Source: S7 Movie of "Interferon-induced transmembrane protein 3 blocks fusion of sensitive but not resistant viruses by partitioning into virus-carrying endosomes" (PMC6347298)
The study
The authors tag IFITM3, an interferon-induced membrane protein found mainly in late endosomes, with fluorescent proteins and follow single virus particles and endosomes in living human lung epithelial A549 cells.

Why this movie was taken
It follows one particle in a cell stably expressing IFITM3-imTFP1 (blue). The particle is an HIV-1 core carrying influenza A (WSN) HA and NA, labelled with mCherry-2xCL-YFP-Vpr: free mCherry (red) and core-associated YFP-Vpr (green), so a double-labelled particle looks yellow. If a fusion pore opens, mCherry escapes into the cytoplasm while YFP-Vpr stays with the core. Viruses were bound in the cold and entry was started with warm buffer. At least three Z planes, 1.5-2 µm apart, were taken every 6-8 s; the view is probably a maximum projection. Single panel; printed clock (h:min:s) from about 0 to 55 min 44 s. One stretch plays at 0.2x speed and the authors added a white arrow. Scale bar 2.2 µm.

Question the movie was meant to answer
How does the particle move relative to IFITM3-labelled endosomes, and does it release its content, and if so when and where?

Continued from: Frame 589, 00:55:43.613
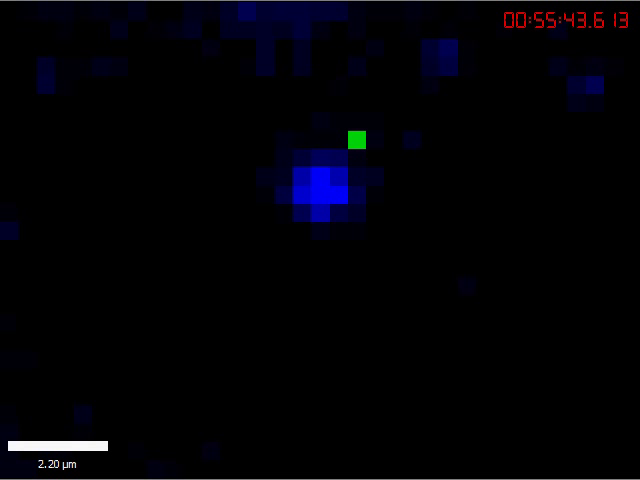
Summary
Influenza HA binds cell-surface sialic acid and, after endocytosis, refolds at low pH to fuse the virus with the endosome; IFITM3 hinders pore opening. From 0:00 to 15:43 the arrowed virus kept mCherry with YFP-Vpr and crept about 1.8 µm, nearly all before 8 min, while IFITM3 endosomes made larger, reversing movements, probably on microtubules. After edge contacts at 7:49-8:31 and 10:13-10:25, one IFITM3 endosome stayed close from 14:43, switching sides and overlapping the virus clearly at 15:07 and 15:19-15:25. It was about 1.5 µm away at 15:43 and 1.4 µm at 15:49. mCherry disappeared between those two times and never returned, whereas YFP-Vpr remained, as expected if a fusion pore freed the content but left the core. The neighbouring virus kept both labels until last seen at 18:19. The core then stayed within about 0.9 µm of the release site until about 33 min, crept about 2 µm by 43 min, and was still visible at 59:49. Its YFP-Vpr, steady from 6 to 14 min, fell to about a fifth by 30-35 min, probably in part because Vpr left the core. IFITM3 endosomes touched it repeatedly without carrying it.

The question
The movie answers this partly. Whether and when are clear: the virus releases mCherry between 15:43 and 15:49, both labels being present at the first time and YFP-Vpr alone at the second. Its movement is also clear: it stays put while an IFITM3 endosome visits it, and the two do not travel together. Where is less certain. Separation of 1.4-1.5 µm on both sides of release favours an IFITM3-poor compartment, and another movie of the study (S6) shows a similar sequence of brief IFITM3 encounter and later release outside it. But the last broad overlap, at 15:25, precedes release by only 18-24 s, overlap returns at 15:55, and a projection hides depth. No pH or endosome marker identifies the compartment, and one virus cannot show that avoiding IFITM3 allowed fusion.

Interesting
1. Release falls within a minute of repeated visits by one IFITM3 endosome, less than 25 s after its broadest overlap. Contact might deliver acid or alter the virus's compartment, or be coincidence. Confidence in a causal link is low. Test: compare contact timing with randomised tracks over many viruses, using a pH sensor and Rab5/Rab7 markers.

2. The released core loses most of its YFP-Vpr over about 15-20 min, then keeps a dim remnant. Shedding of fluorescent Vpr after fusion is known, with half-times of about 10 min in related pseudoviruses (PMC4625717). Confidence is moderate, because bleaching, focus, bleed-through and display limits also change the signal. Test: track Vpr on fused and unfused particles side by side with a capsid label.

3. The core stays almost in place after release, then creeps slowly. It may remain attached to its endosome or be trapped in crowded cytoplasm. From about 57 to 59 min it and a neighbouring IFITM3 endosome show the same small net shift, so drift explains some late movement. Test: label the endosomal membrane and a fixed reference, then disrupt actin or microtubules.

4. A separate mCherry particle rides in an IFITM3 endosome at every sample from 38:01 to 41:19, with steps of 3-5 µm, and keeps its content. It is probably an intact, trapped virus. Confidence in the shared travel is good; its YFP-Vpr and later fate are uncertain. Test: track it with bleed-through controls and ask whether IFITM3 knockdown restores release.

